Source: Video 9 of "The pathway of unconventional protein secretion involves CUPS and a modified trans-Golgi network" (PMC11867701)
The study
The authors starve budding yeast (Saccharomyces cerevisiae) in 2% potassium acetate, which triggers the release of certain cytoplasmic proteins that cannot enter the ER-Golgi pathway. They use mutants, secretion assays and live imaging to ask which Golgi-related membranes and proteins take part.

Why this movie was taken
It follows two trans-Golgi network (TGN) proteins during starvation, for comparison with a similar movie of growing cells. Cells express Drs2-3xCherry (magenta; a transmembrane lipid flippase of the TGN) and GFP-Tlg2 (green; a t-SNARE that marks the early TGN in growing cells). Overlap appears white. Filmed at 2 h of starvation by super-resolution confocal live imaging (SCLIM), at room temperature. Single panel: a deconvolved 3D rendering built from optical sections 100 nm apart, with X and Y axes drawn. Images are 10 s apart, played at 20× speed; the file has about 16 distinct images. Grid unit 0.54 µm. No clock is printed, and cell outlines are not labelled.

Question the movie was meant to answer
In starved cells, how are Drs2 and Tlg2 distributed relative to each other, and does the labelling of individual structures change over time?

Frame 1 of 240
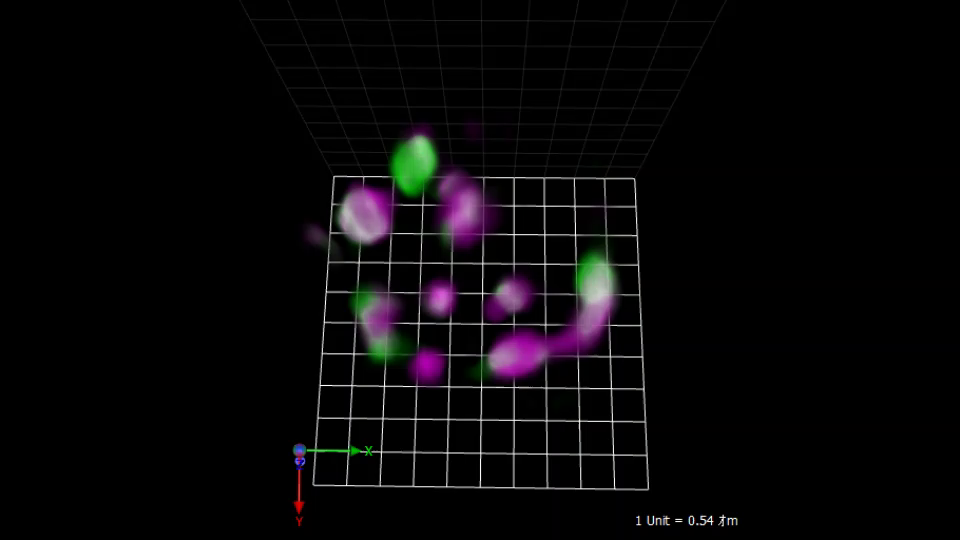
Budding yeast do not stack their Golgi: separate cisternae lie scattered in the cytoplasm, and each matures by exchanging its resident proteins. In growing cells the t-SNARE Tlg2, which receives vesicles returning from endosomes, peaks before the late-TGN marker Sec7 [PMC6703704], and Drs2 largely coincides with Sec7, also after nitrogen starvation [PMC7615381]. Drs2 should therefore become prominent after Tlg2; it flips phosphatidylserine to the cytosolic leaflet and primes vesicle budding. Potassium acetate starvation changes membrane traffic, so the movie asks whether the two proteins still succeed each other on individual membranes or settle into a different arrangement.

After 2 h of starvation, the TGN persists as roughly ten bodies, mostly about 0.5-1 µm across, spread over a region about the size of one cell. Most show both proteins, but unevenly: Tlg2 often caps or flanks a Drs2-rich domain. One body is dominated by Tlg2, while a small one shows only Drs2. The longest structure has a Tlg2-rich end and a Drs2-rich arm joining a second body, suggesting segregated domains on continuous membrane, although closely apposed compartments, or ones lying at different depths in this view, could look the same. Side-by-side zones need not be a starvation effect, because Tlg2 and Sec7 also occupy mostly separate, adjacent regions in growing cells [PMC10361720]. A single time point cannot tell maturation stages from stable zones.

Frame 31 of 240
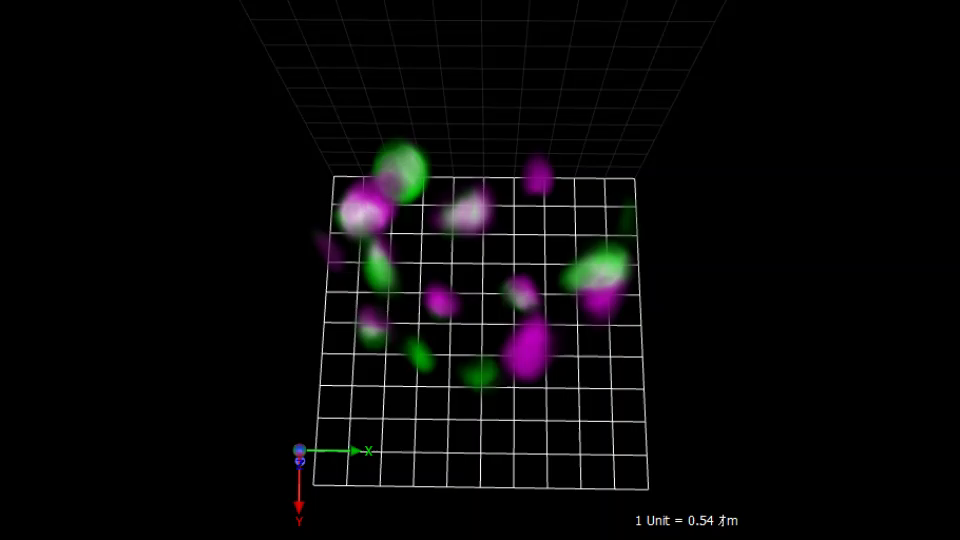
Over about 20 s, the starved cell's TGN parts, sorts and begins to mature. The Drs2-rich arm, continuous at 0 s, has already broken by 10 s; its remainder draws back and by 20 s is a Drs2 domain under a Tlg2-rich cap. That fits scission and retraction of a tubule, although two touching compartments moving apart would look similar. The body at the arm's other end becomes nearly pure Drs2, losing its Tlg2-overlapping end while a Tlg2 body beside it grows clearer and separates, so the two proteins probably sort into different membranes here.

One of the two small central bodies gives the cleanest sign of maturation: it holds its Drs2 but loses most of its Tlg2, as expected if Tlg2 is retrieved. The other stays mixed, so the changes are not synchronous. The Tlg2-dominated body meanwhile gains Drs2 overlap, also the expected direction.

Other changes do not follow that order. An elongated mixed body doubles its Tlg2 relative to Drs2 by 10 s, then is replaced by two bodies, one Tlg2-rich and one mixed, as if it had divided. A small Drs2 body fades where a Tlg2 body then appears; at 10 s the two lie side by side, so this is replacement by a neighbour rather than reversal.

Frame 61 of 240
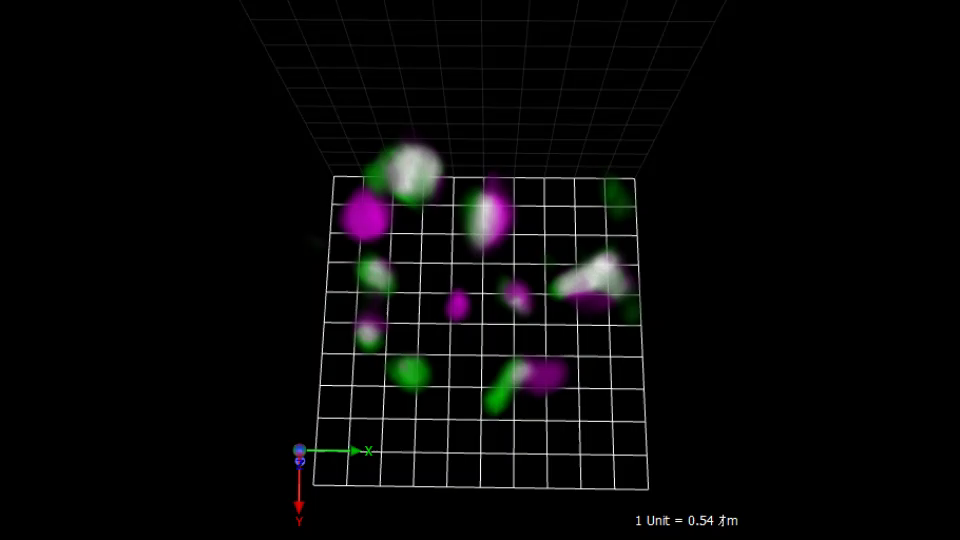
Between 20 and 40 s, several membranes of the starved cell's TGN lose Tlg2 and keep Drs2, the direction expected of maturation. The small central body that had already lost most of its Tlg2 becomes Drs2-only, its Drs2 now slowly declining. In the large cluster, the mixed body loses nearly all its Tlg2 overlap by 30 s and is Drs2-only at 40 s. Tlg2 is probably being retrieved in vesicles as Drs2 stays, although in the cluster a Tlg2-bearing neighbour moving off the line of view would look alike.

The Tlg2-rich body touching it gains Drs2 until the two overlap over most of it. A Tlg2-only lobe remains on one side, so this may be Drs2 arriving on early TGN membrane or a second, mixed compartment lying against it. The Tlg2 cap on the other side of the cell also becomes strongly mixed.

One mixed body resolves into Tlg2 and Drs2 sides, so zones can coexist during exchange. A small Drs2 body approaches it over successive images and by 40 s appears only as a faint tip on it, while that body's Drs2 rises. Joining or docking therefore explains its disappearance better than breakup into carriers. A Tlg2 body extends to meet a dimming Drs2 body, overlapping at the junction; contact, fusion or mere apposition would look alike.

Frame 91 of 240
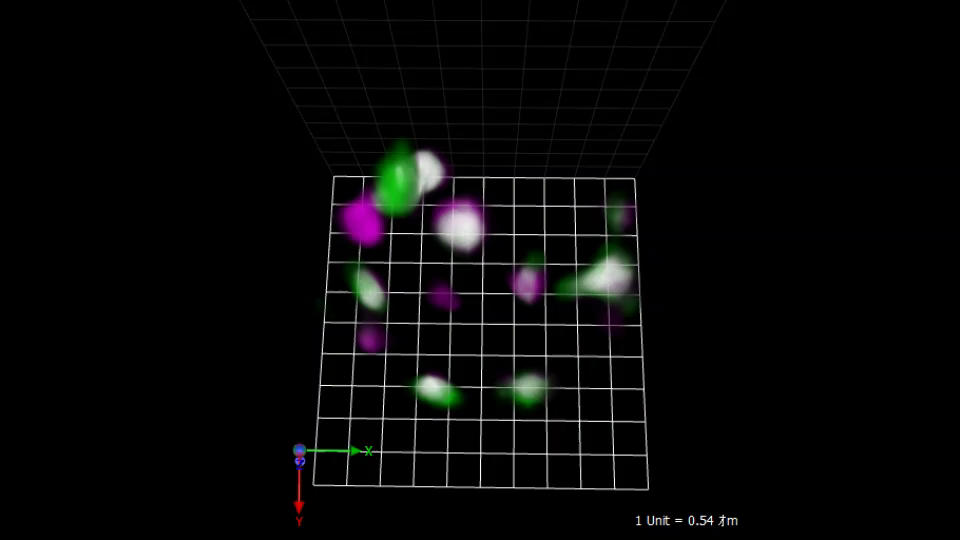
Over the 20 s from 40 to 60 s, early TGN membranes in the starved cell acquire Drs2. A body carrying almost only Tlg2 through 50 s has a strong Drs2-overlapping end by 60 s, so Drs2 can arrive within about one sampling interval, unless a mixed body has taken its place. Its Tlg2-rich neighbour also becomes mixed as the dim Drs2 membrane beside it stretches toward the large mixed body, then vanishes; Drs2 may have passed between them, though delivery by vesicles is equally possible. The two-sided body now overlaps almost throughout, so its zones were transient.

At the cell's opposite side, a Drs2-rich neck links two small bodies at 50 s. By 60 s they are apart, one mixed and the other dim and Drs2-only, probably reflecting sorting during separation. The central body that had lost its Tlg2 now loses Drs2 too, to about half its level at 40 s, consistent with late-TGN consumption into carriers.

The large cluster now shows distinct Tlg2-rich and mixed bodies, so at least part of the overlap there belonged to a second compartment. Tlg2 overlaps the adjacent Drs2 body only at 50 s, suggesting contact, brief exchange or one body passing in front of the other.

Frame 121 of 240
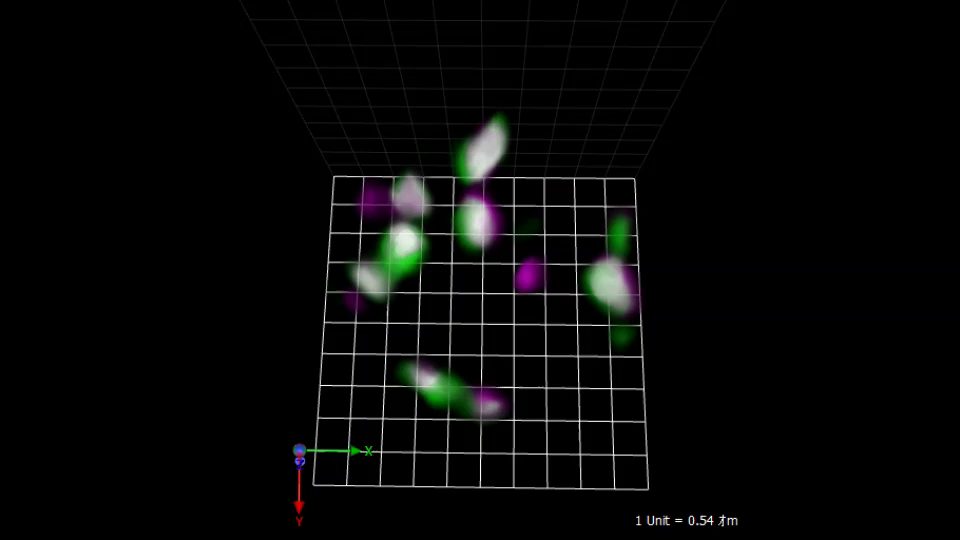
Between 60 and 80 s, the starved cell's TGN exchanges both proteins, with late bodies emptying and many others becoming more fully mixed. The remaining central body gives the clearest case of the expected order: it starts mixed with a small Tlg2 cap, then by 70 s is Drs2-only beside a separate Tlg2 fragment, which almost vanishes by 80 s. Tlg2 has probably been sorted off the maturing membrane into a retrieval carrier, while Drs2 stays. The other central body, Drs2-only for about 40 s, is a trace at 70 s and gone at 80 s, completing a run from mixed to Drs2-only to consumed.

Across the cell, Drs2 and Tlg2 overlap rises sharply by 70 s, and a large mixed body becomes mixed almost throughout. In the cluster, the Tlg2-rich body acquires a Drs2 domain by 70 s while its Drs2-only neighbour shrinks and dims, so that neighbour may be supplying Drs2 or breaking up; the cluster then rearranges too much to assign identities confidently.

Domains also re-form: the large mixed body has opposite Tlg2 and Drs2 margins at 80 s, and two mixed bodies become bridged by Tlg2-rich membrane, through contact or fusion. One small mixed body turns Tlg2-dominated, against the usual order, unless another replaced it.

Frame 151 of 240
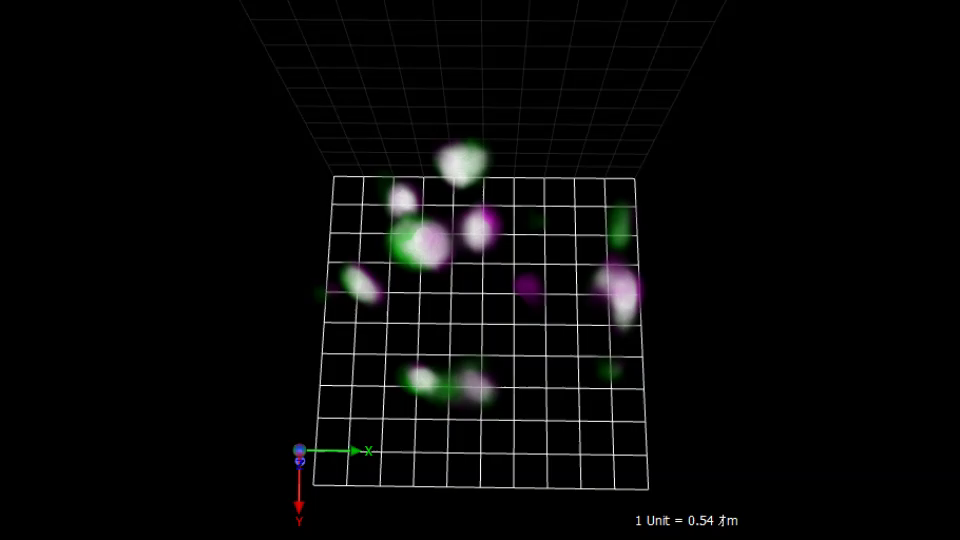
Between 80 and 100 s, the starved cell's TGN converges on mixed membranes: Tlg2-rich bodies gain Drs2 overlap while Drs2-only bodies fade, so both single-protein classes shrink. The large Tlg2-rich body in the cluster, which had only a small Drs2 domain, overlaps with Drs2 over most of its area by 90 s; by 100 s Tlg2 alone remains as a crescent along one side. Its two-sided neighbour loses its Tlg2 margin, then gains a stronger Drs2 edge. The large mixed body across the cell likewise loses its Tlg2 border and becomes richer in Drs2. It trails a faint Tlg2 extension at 90 s and lies apart from a Tlg2 fragment at 100 s, as retrieval would predict, though a similar fragment was already nearby. Gain of Drs2 by early membranes is the expected direction, but none of these bodies goes on to become Drs2-only here.

The central Drs2-only body stretches and falls to about half its signal without regaining Tlg2, probably shedding carriers. Faint Drs2 bodies in the cluster also fade.

Exchange remains uneven: the Tlg2-bridged pair stays linked while its proteins redistribute, and a small Tlg2 body shows only brief Drs2 overlap, perhaps transient contact.

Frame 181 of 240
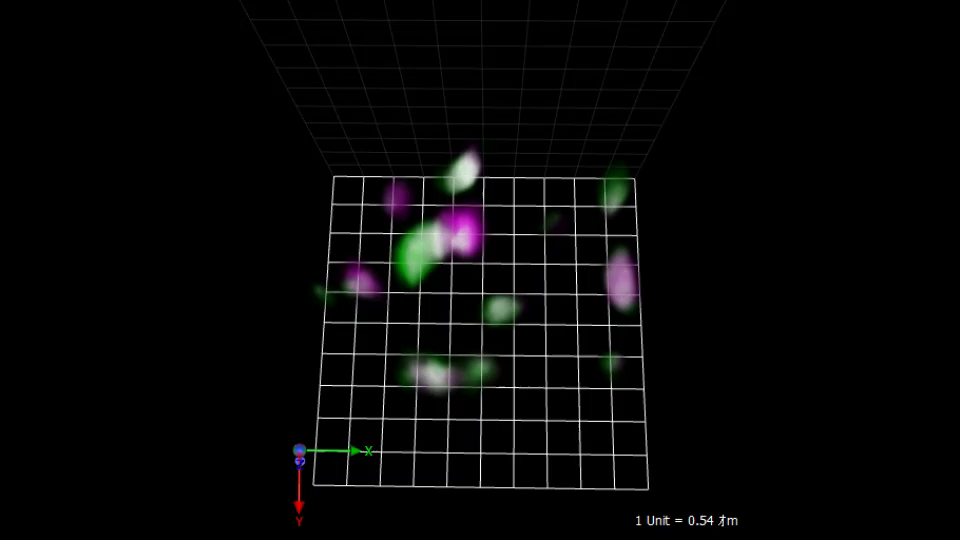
The starved cell's TGN again runs the Tlg2-to-Drs2 succession between 100 and 120 s, most clearly on isolated bodies. Two small ones flanking the cluster are mixed at 100 s. One dims and becomes almost Drs2-only by 120 s, while the other stays mixed at 110 s, then has only about half as much Tlg2 relative to Drs2. Tlg2 has probably been retrieved from both, more completely from the first. The central Drs2-only body is gone by 110 s, consistent with consumption into carriers. A mixed, Tlg2-leaning body near there at 120 s is more likely an arrival than its reversal.

The cluster behaves differently: its two large bodies meet in one broadly overlapping mass at 110 s, then resolve into a Tlg2-dominated body and a Drs2-rich one, sharing a mixed junction. This could be transient fusion followed by sorting, or close apposition. Either way, the extensive overlap there was not lasting, and part of it may have been one body lying over the other.

The Tlg2 bridge between the other pair disappears by 110 s; by 120 s one member is mixed, the other Tlg2-rich.

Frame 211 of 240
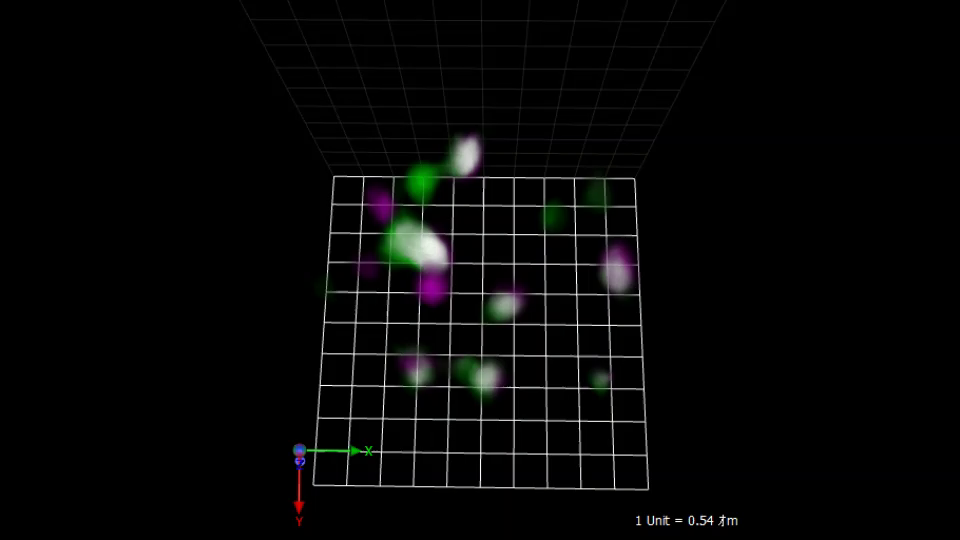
The starved cell's TGN completes another Tlg2-to-Drs2 succession between 120 and 140 s. The small body flanking the cluster that was Drs2-rich with residual Tlg2 is Drs2-only by 130 s and nearly gone by 140 s, as expected if Tlg2 is retrieved before the late TGN is consumed into carriers. Its Drs2-dominated counterpart keeps nearly the same Drs2 signal throughout, so consumption does not follow Tlg2 loss at a fixed delay.

The cluster's two bodies again overlap, forming a graded Tlg2-mixed-Drs2 mass at 130 s. By 140 s a large mixed body keeps a Tlg2 margin, with a distinct Drs2-only body against its opposite end. This repeated joining and segregation suggests exchange or sorting at contacts, although apposition remains possible. A Tlg2-only body also appears nearby at 140 s, about 0.4 µm from a faint Tlg2 spot seen at 130 s beside the persisting Drs2 body. It is faintly linked to a mixed body that has lost its Tlg2-rich end, so it may be that spot enlarged, membrane sorted from the mixed body, or an arrival.

Elsewhere, the Tlg2-rich member of the former bridged pair becomes mixed by 130 s, and the central mixed body gains a Drs2 edge by 140 s.

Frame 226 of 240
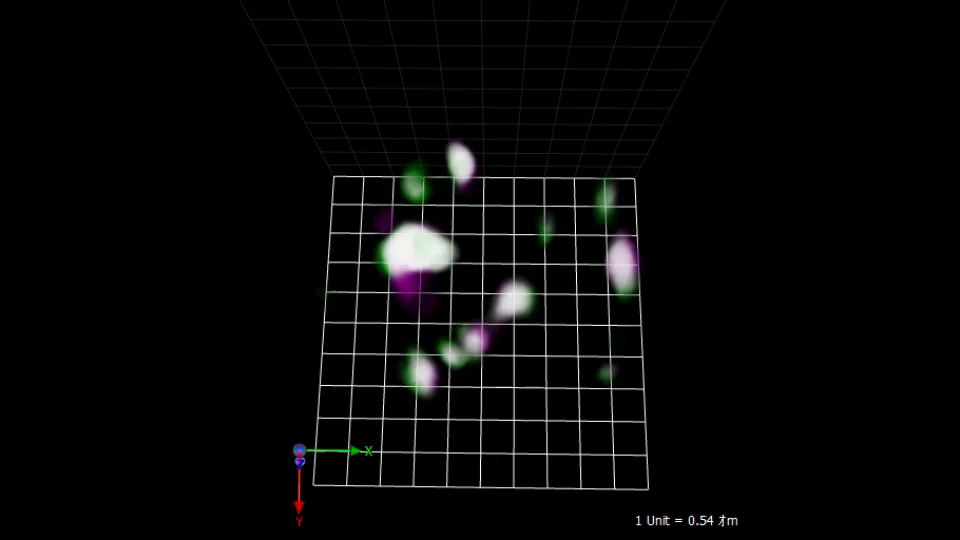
The starved cell's TGN shows more co-residence within one 10 s interval (140-150 s), with Drs2 overlap appearing on membranes that had carried only or mainly Tlg2. The Tlg2-only body beside the cluster now has a mixed centre and a Tlg2 rim, and two faint Tlg2 bodies across the cell also gain overlap. The large cluster body becomes mixed almost throughout, keeping only a thin Tlg2 edge. Total displayed Drs2 rises by about two-thirds and Tlg2 by about half, too much for protein delivery in 10 s, so display scaling or focus contributes. Scaling alone would not put Drs2 on the Tlg2-only body, which does not brighten in Tlg2, so Drs2 has probably arrived there by vesicles or contact, unless weak Drs2 lay below the display threshold. This overlap returns to about the level of 90-110 s rather than exceeding it.

The remaining flanking Drs2-only body dims against this trend, fitting late-TGN consumption. The Drs2 body against the cluster spreads along its edge and may be partly merging with it. The faint link to the former Tlg2-only body is no longer visible. The central body now extends a faint tail toward a small Drs2-edged body, itself touching another mixed body, suggesting tubulation or contact. In this starved cell the two proteins are still redistributing rather than held in fixed zones.

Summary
Yeast TGN cisternae are separate membranes that exchange resident proteins. In growing cells Tlg2 peaks before the late-TGN marker Sec7 [PMC6703704], with which Drs2 largely coincides [PMC7615381], so Drs2 should follow Tlg2. After 2 h of starvation, this cell keeps roughly ten such bodies, most showing both proteins in unequal, often side-by-side domains (0 s). Their composition changes within 10 s. The clearest successions are on small isolated bodies. One central body loses its Tlg2 between 0 and 30 s, stays Drs2-only to 60 s and is gone by 80 s. A second loses a Tlg2 cap between 60 and 70 s, dims by 100 s and is gone by 110 s. A third goes from mixed at 110 s to Drs2-only at 130 s to nearly gone at 140 s. All three were probably consumed into carriers. Meanwhile, the cluster's large bodies repeatedly join and re-segregate, showing distinct Tlg2 and Drs2 ends at 120 s. Overall overlap is modest until 50 s, climbs from 60 s to a high level at 90-110 s, falls at 120-140 s and rises again at 150 s. Exchange therefore continues, but not as one synchronous, one-way sequence.

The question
The movie answers partly. In this starved cell, Drs2 and Tlg2 share most TGN bodies as viewed, with Tlg2 often at one edge, alongside fewer bodies dominated by one protein (frames 1, 61, 121, 181). Labelling clearly changes over time. Several bodies move from mixed toward Drs2, most convincingly the isolated ones (frames 1-61, 91-121 and 151-211). Others seem to gain Tlg2 or re-form domains (frames 31, 121, 181). Overlap is about equally high near frame 166 and at frame 226. It is greater here, and in the companion movie of another starved region, than in the growing-cell movie, where the two labels lie more apart; display settings, one viewing direction and few cells keep this suggestive. Sampling at 10 s, motion, and bodies crossing at different depths leave many identities uncertain, so true reversal is unproven, and the movie cannot show whether exchange is slower or less ordered than during growth.

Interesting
1. Large bodies join and re-segregate (100-150 s). This could be fusion followed by sorting, or close apposition; confidence in the changing contact is high, in fusion low. Photoconverting Drs2 on one body, with faster volumes, would show whether it enters the neighbour; impairing Tlg2 function through Vps45 would test SNARE dependence.

2. Drs2-only bodies last for different times: one nearly vanishes within about 10-20 s, two in the cell's centre last about 40 s, and another persists while dimming at the end. Carrier formation may be variably delayed after Tlg2 loss. Confidence is moderate, because bodies may leave the volume. Tracking many with a clathrin adaptor, and in adaptor mutants, would test this.

3. Co-residence fluctuates across the whole cell, high at 90-110 s, lower at 120-140 s and high again at 150 s, and it fluctuates in the companion starved region too. Starvation may blur the early-late boundary, or several large bodies may happen to pass through a mixed phase or overlap in view together. Confidence in the swing is moderate, in its cause low, because total signal also jumps in the last image of both movies. Raw intensities measured in three dimensions from many starved and growing cells, including single-label controls and longer recordings, would decide.

